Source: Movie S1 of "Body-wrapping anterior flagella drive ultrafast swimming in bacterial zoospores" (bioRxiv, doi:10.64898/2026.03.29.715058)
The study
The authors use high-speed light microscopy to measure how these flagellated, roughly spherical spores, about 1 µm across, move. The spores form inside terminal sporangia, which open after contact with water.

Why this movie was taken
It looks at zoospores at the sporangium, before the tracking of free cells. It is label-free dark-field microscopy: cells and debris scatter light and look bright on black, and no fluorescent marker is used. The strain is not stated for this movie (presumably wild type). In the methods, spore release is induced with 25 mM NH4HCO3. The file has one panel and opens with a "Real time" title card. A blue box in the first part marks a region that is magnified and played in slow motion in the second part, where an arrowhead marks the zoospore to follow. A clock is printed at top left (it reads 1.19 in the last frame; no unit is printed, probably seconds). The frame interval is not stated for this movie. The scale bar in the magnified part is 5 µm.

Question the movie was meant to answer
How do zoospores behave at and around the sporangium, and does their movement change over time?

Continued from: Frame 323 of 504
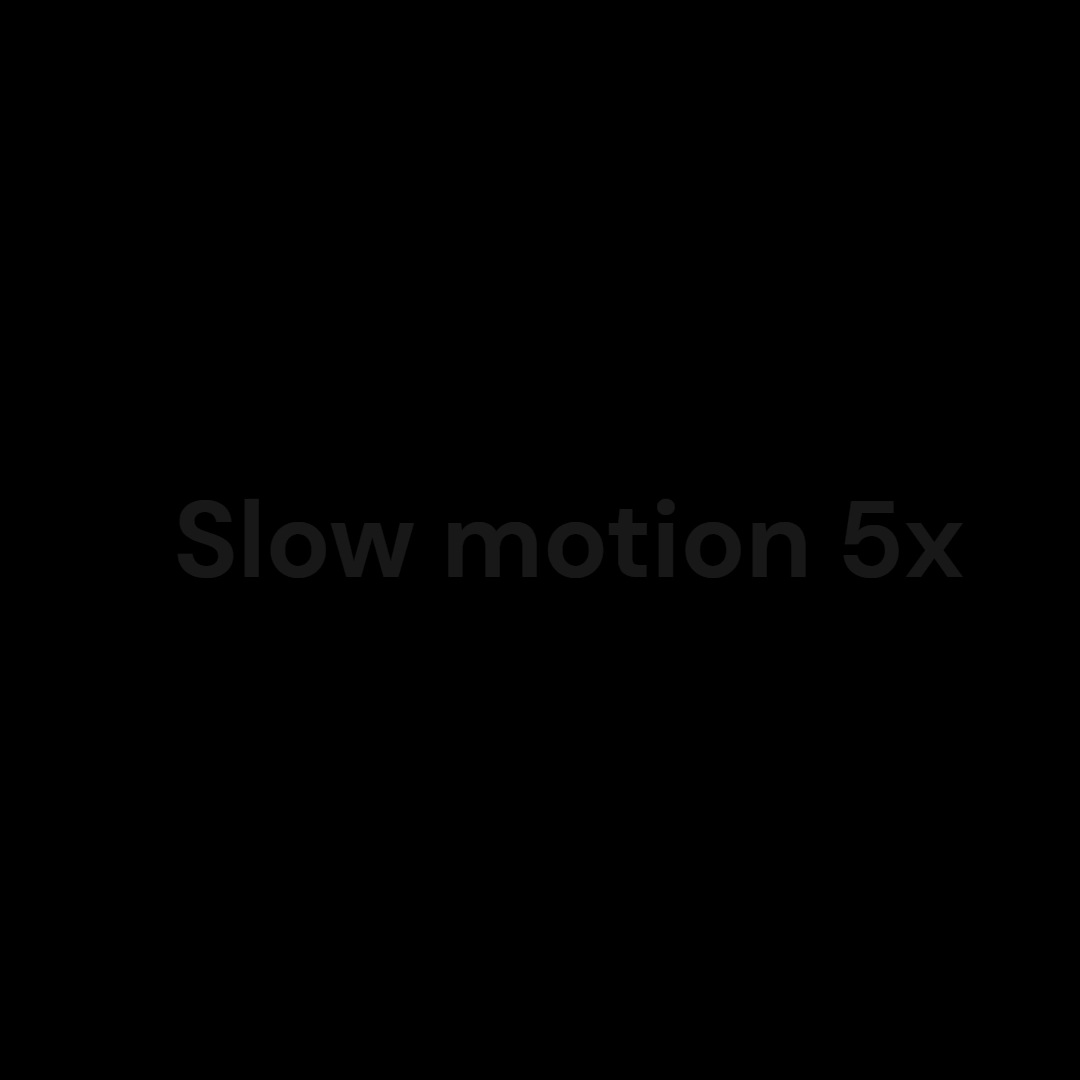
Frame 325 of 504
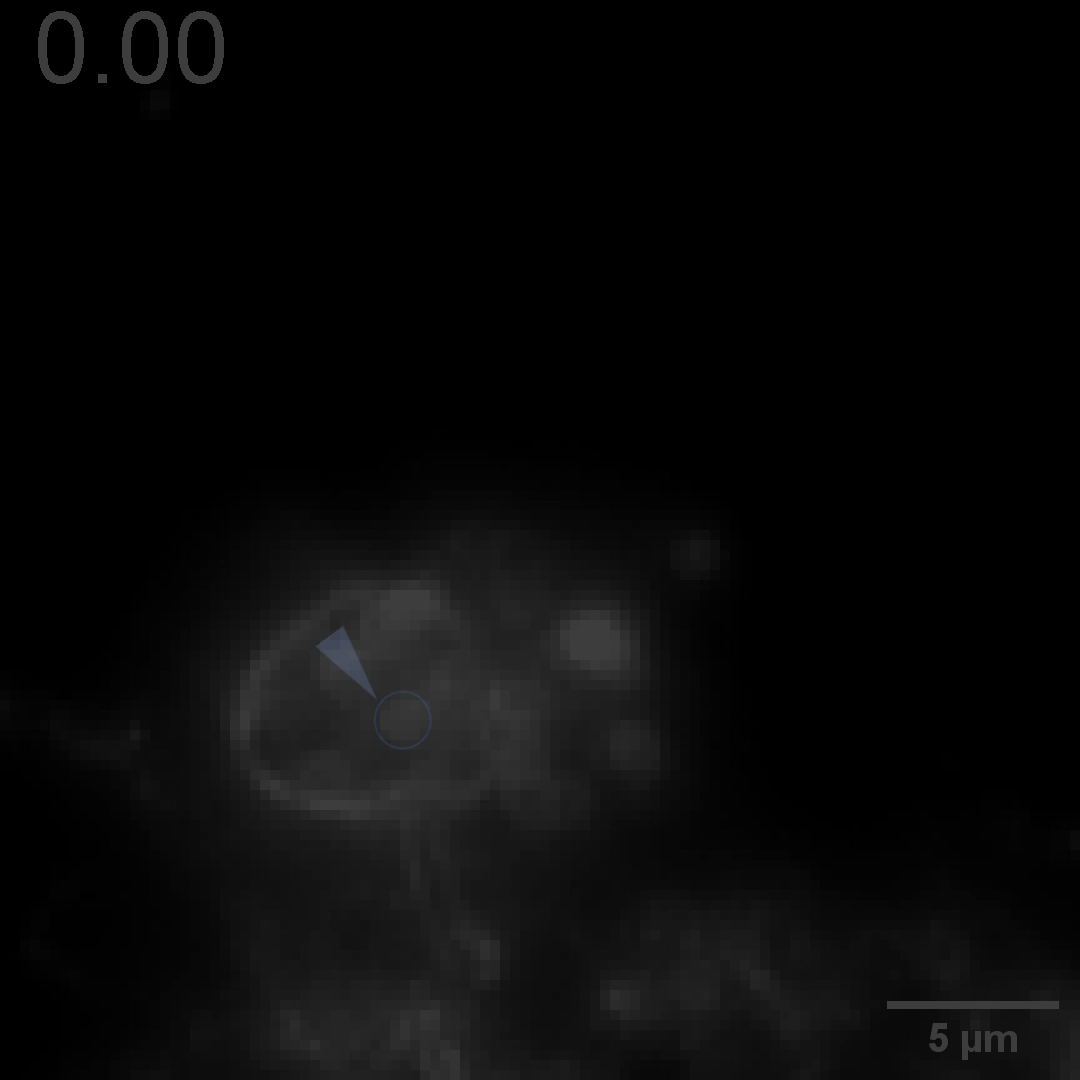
The marked zoospore starts at the sporangium, apparently still among its contents. Its circled position lies within the rim's outline, about 5 µm from the far wall and toward the open side. The cell itself is barely distinguishable from the material around it, and this projection cannot exclude a spore lying just above or below the sporangium.

The sporangium is now seen as a cup about 7 µm across. Its rim is distinct along the closed side and is lost toward the cluster of released or half-released spores, which supports a breach there. A thin strand running from its base toward the mycelium is probably the stalk. If so, the case is anchored, and a cell leaving it need not drag the sporangium along.

The outer spores of the cluster scatter strongly as one intense spot, and the tethered body lies about 4 µm beyond it. That arrangement fits the real-time view near 5.5 better than the last one, so this sequence probably goes back over the final second of that part. The clock still reads 0.00 and only the fade-in changes, so motor activity cannot be judged yet.

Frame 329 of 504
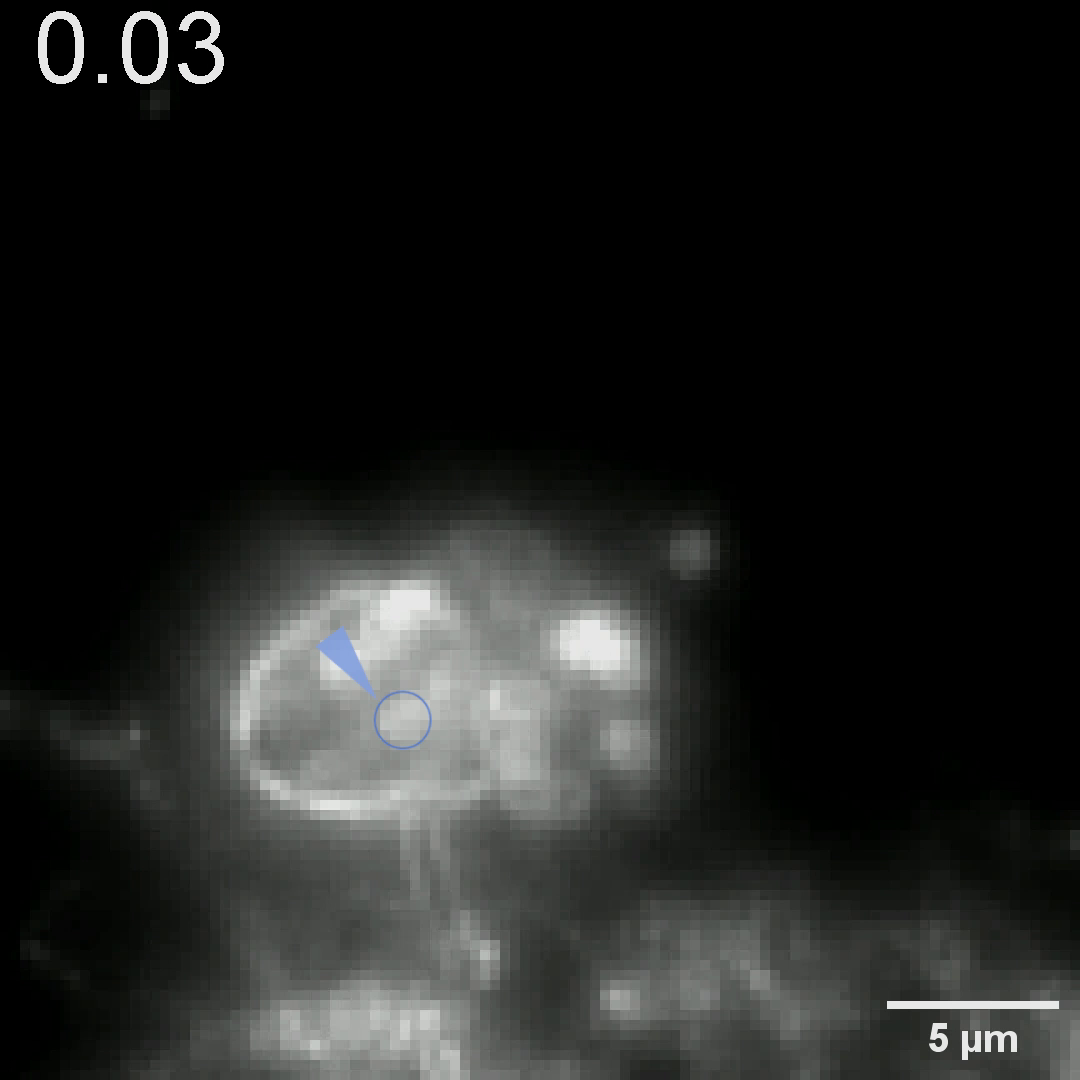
The marked zoospore is still being held inside the open sporangium and is not swimming. It appears as a faint round body that stays within its circle from 0.00 to 0.03. A free swimmer at 100 µm/s would have covered about 3 µm in that time, if the clock is in seconds. Idle motors would explain this, but so would turning flagella whose thrust is resisted by matrix, neighbouring spores or the envelope.

The sporangium now looks partly emptied. Darker spaces lie behind the intact rim, and denser material remains near the upper wall and toward the breach, consistent with earlier spore loss. The strand at its base resolves into two parallel lines about 1 µm apart, probably the side walls of a stalk hypha.

The spores at the opening hold their places, and the separate body beyond them shifts only about 0.2 µm, as expected from Brownian motion. The overall brightening is the fade-in, so no cell has been shown to switch on yet.

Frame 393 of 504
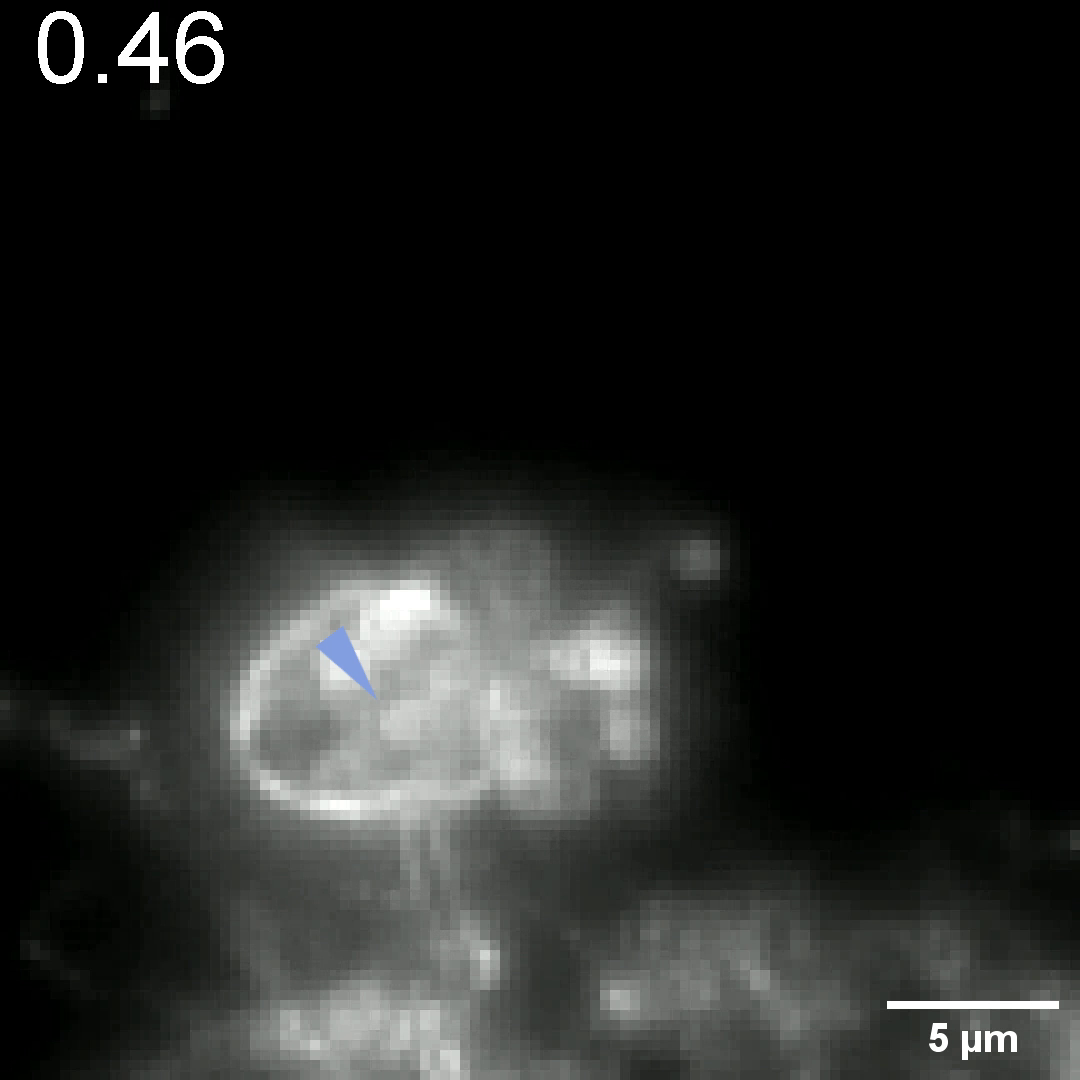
The marked zoospore remains held inside the open sporangium. From 0.03 to 0.46 a round, spore-sized body stays at the same place to within about 0.3 µm, and it is still there after the authors' circle goes. If the clock is in seconds, a swimmer at 100 µm/s would have travelled about 40 µm, and even an unpowered free sphere this size would typically diffuse nearly 1 µm. Residual matrix, neighbours or the envelope are therefore probably restraining it. That restraint could hide turning flagella, so idle motors cannot be assumed.

Spores at the opening have more freedom. The intensely scattering outermost body shifts about 0.5 µm, dims and becomes uneven, perhaps because it is two overlapping spores, while the one beneath it moves closer. Thermal motion or weak flagellar tugging could do this. The separate body outside shifts only about 0.3 µm, so it may be tethered too. The envelope and stalk stay put, and no spore leaves.

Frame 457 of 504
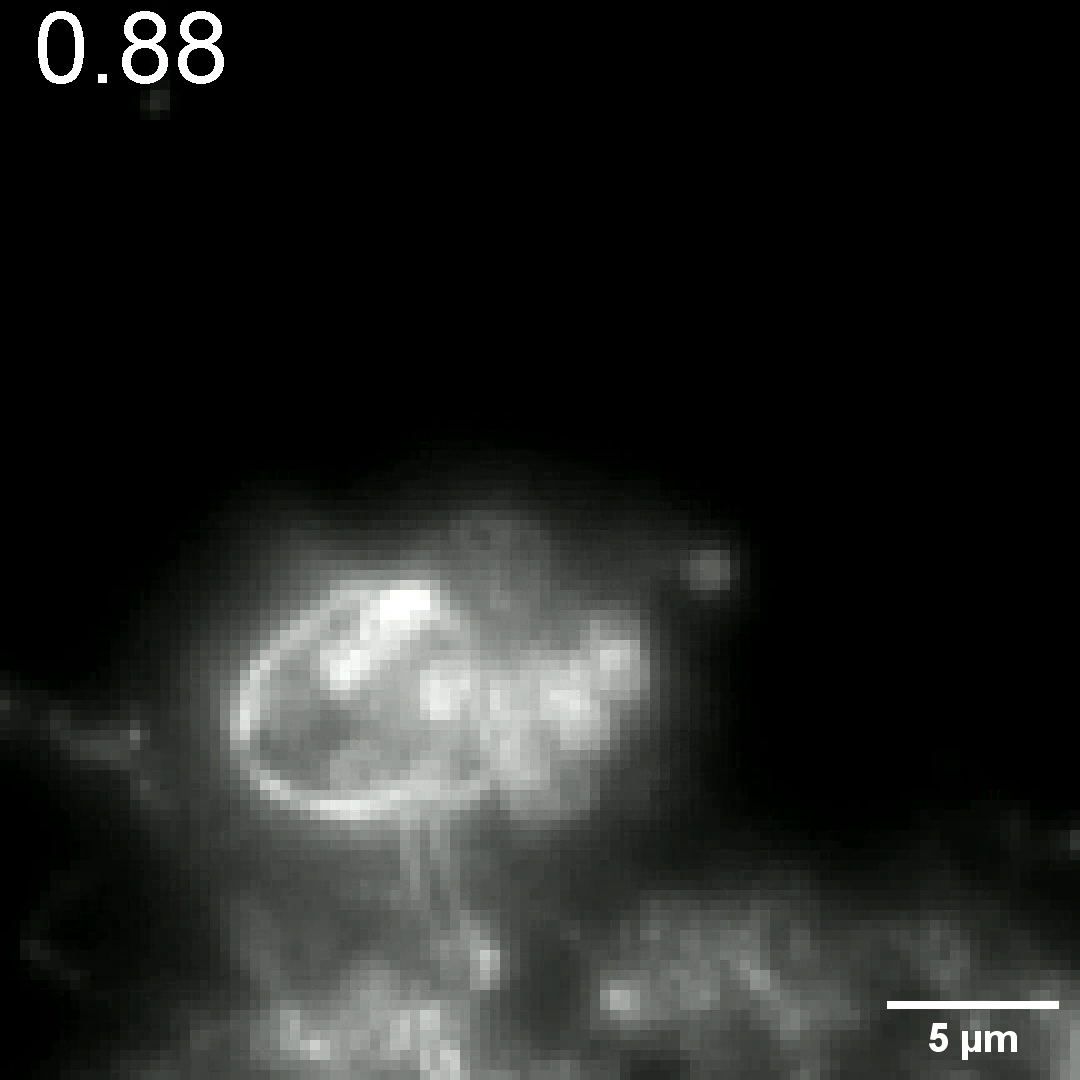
The marked zoospore has begun to move within the open sporangium. It stays within about 0.3 µm of its place until 0.80, is about 0.5 µm away by 0.83 and just over 1 µm toward the breach by 0.87–0.88. The body can be followed through these small successive steps, so a different spore rising into focus is unlikely. It moved in about 0.05 s roughly three times as far as an unpowered free sphere would typically diffuse, after being confined for most of a second. Turning flagella pulling it loose would explain that, whether the motors had just started or had been working against restraint.

At the opening, the lower outer spore shifts back and forth by up to about 1 µm, then moves about 1.5 µm inward between 0.84 and 0.88. This favours flagellar tugging over the purely thermal motion considered earlier, though contact between moving spores could add to it. The envelope and stalk stay still, arguing against movement of the whole case, and no spore has left.

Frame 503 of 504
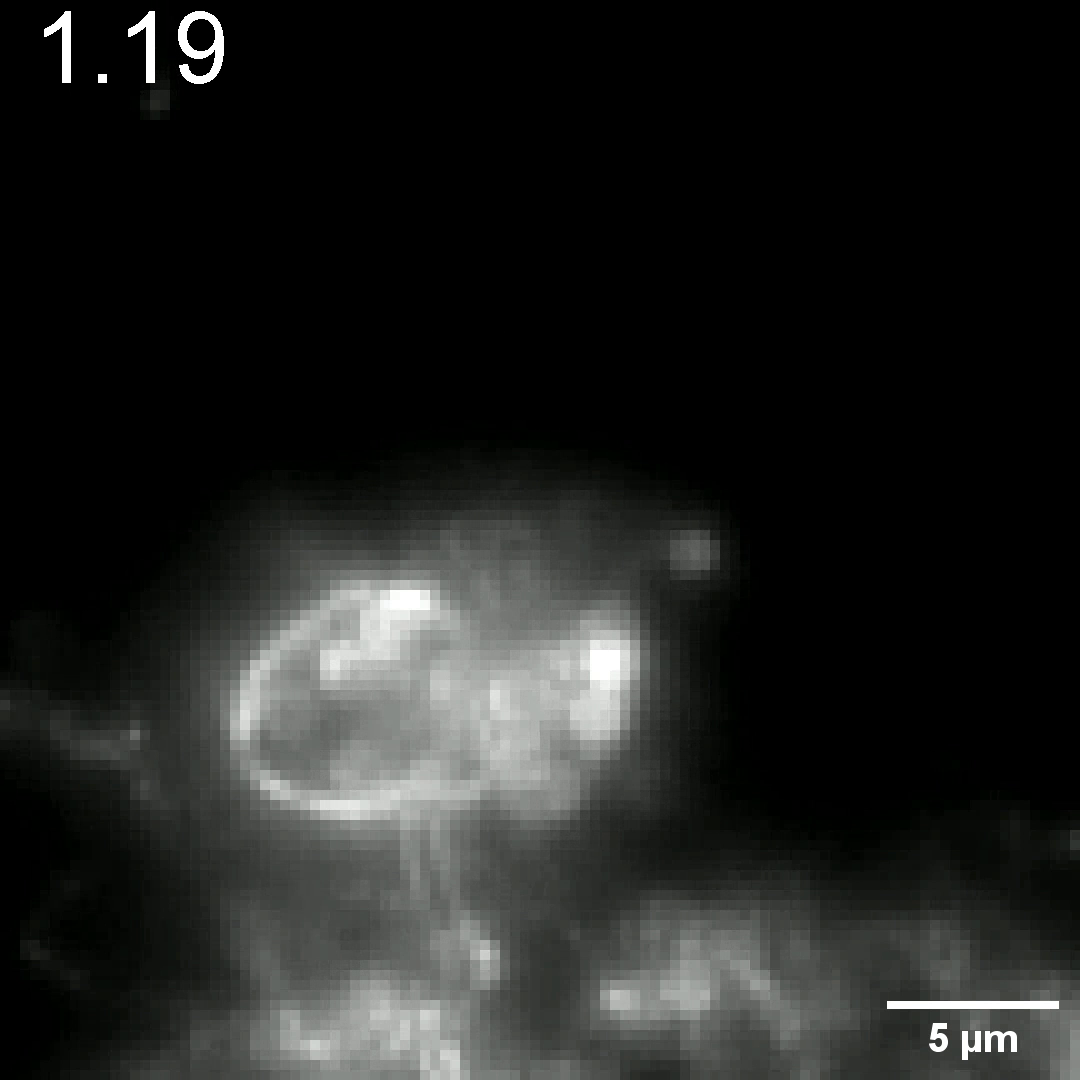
The marked zoospore has left the sporangium under its own flagellar power. Except for one image at 0.89, when it is lost among its neighbours, the same round body can be followed at 10 ms steps from its held place, through the contents near the breach (0.90–0.93), past the upper margin (about 0.94–0.96) and into open liquid, fading out of focus by about 1.09. With the clock in seconds, it averages about 60 µm/s net while crossing contents and margin, on an uneven path, and then keeps about 90–110 µm/s from 0.97 to 1.07. The rise could mean drag easing beyond residual matrix and neighbours, or motors reaching full output; travel through the focal plane also hides part of each step.

The surrounding scene matches the end of the real-time part, so this is the same departure that appeared there at 6.45–6.60, and that swimmer did come from inside the sporangium. Its neighbours at the opening rearrange but stay, and the envelope and stalk do not move. The separate outer body shifts only about 0.7 µm, within the range it has kept throughout, so no common current carried the swimmer. A single cell can thus pass from long confinement to fast swimming within about 0.15 s.

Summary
*Actinoplanes missouriensis* sporangia shelter dormant spores until water, here with an inducer, opens the envelope and the spores awaken as flagellated zoospores. In this movie the boxed sporangium is apparently already open: an intact curved rim holds the remaining contents, and loose, spore-sized bodies cluster at the breach. Throughout the real-time part (0–6.60, very probably seconds), fast cells cross the liquid at roughly 80 µm/s, while clustered spores shift but mostly stay and isolated bodies only drift. A body held at a small clump for about 5 s swims off at 5.10–5.35, and a zoospore leaves the boxed sporangium at 6.45–6.60.

The slow-motion part replays that last departure. The marked zoospore stays within about 0.3 µm until 0.80, shifts just over 1 µm by 0.87, passes the margin at about 0.94–0.96, and swims at roughly 100 µm/s until it fades from focus by about 1.09. The envelope and stalk remain still and a nearby tethered body barely moves, so flagellar thrust, not flow, best explains the departure. The moment its motors started was not visible.

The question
The movie answers in good part. Zoospores at the sporangium are mostly held, with small rearrangements, while others swim freely nearby (frames 71–263). Movement does change over time: the marked cell passes from confinement to fast swimming within about 0.15 s (frames 329–503, especially 449–485), and a second cell does much the same at the small clump (frames 217–226). The timing of the change is clear; the cause is not. Motors may have switched on, or already turning flagella may have broken the cell free. The marked cell can be followed at 10 ms steps except briefly at about 0.89, when it is lost among its neighbours. Two departures cannot show how often this happens, and sporangium opening itself was not recorded.

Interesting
1. The departing cell averages about 60 µm/s net while crossing the contents and margin, then holds about 100 µm/s outside. Drag may ease as it clears matrix and neighbours, or motor output may rise. Confidence in the rise is moderate and in its cause low, because depth is hidden. The study's recording of free zoospores at 30 °C uses a speed scale reaching above 500 µm/s, so 100 µm/s need not be full output; the temperature here is not stated. Faster three-dimensional tracking with labelled flagella could separate these.

2. Spores outside the rim stay together while shifting relative to each other, and one stays within about 1 µm for over 6 s, its spread levelling off as a tether would give. Residual matrix or surface appendages may hold them. In other work, spores stay in the sporangium when two matrix-digesting enzymes, GimA and GimB, are missing, and leave at once when either is added [PMC12691653]; these zoospores are also reported to carry type IV pili. Retention is fairly certain, its cause a guess. Added GimA, pilus mutants, and flagellar mutants or motor inhibitors could test adhesion and whether thrust drives the shifting and release.

3. Isolated spore-sized bodies drift freely within Brownian range while swimmers pass. If they are spores, awakening may be staggered, or some may already have stopped. Coexistence is clear; their identity is uncertain. Long-term tracking with membrane-potential and viability dyes could distinguish dormant, stopped and dead cells from debris.

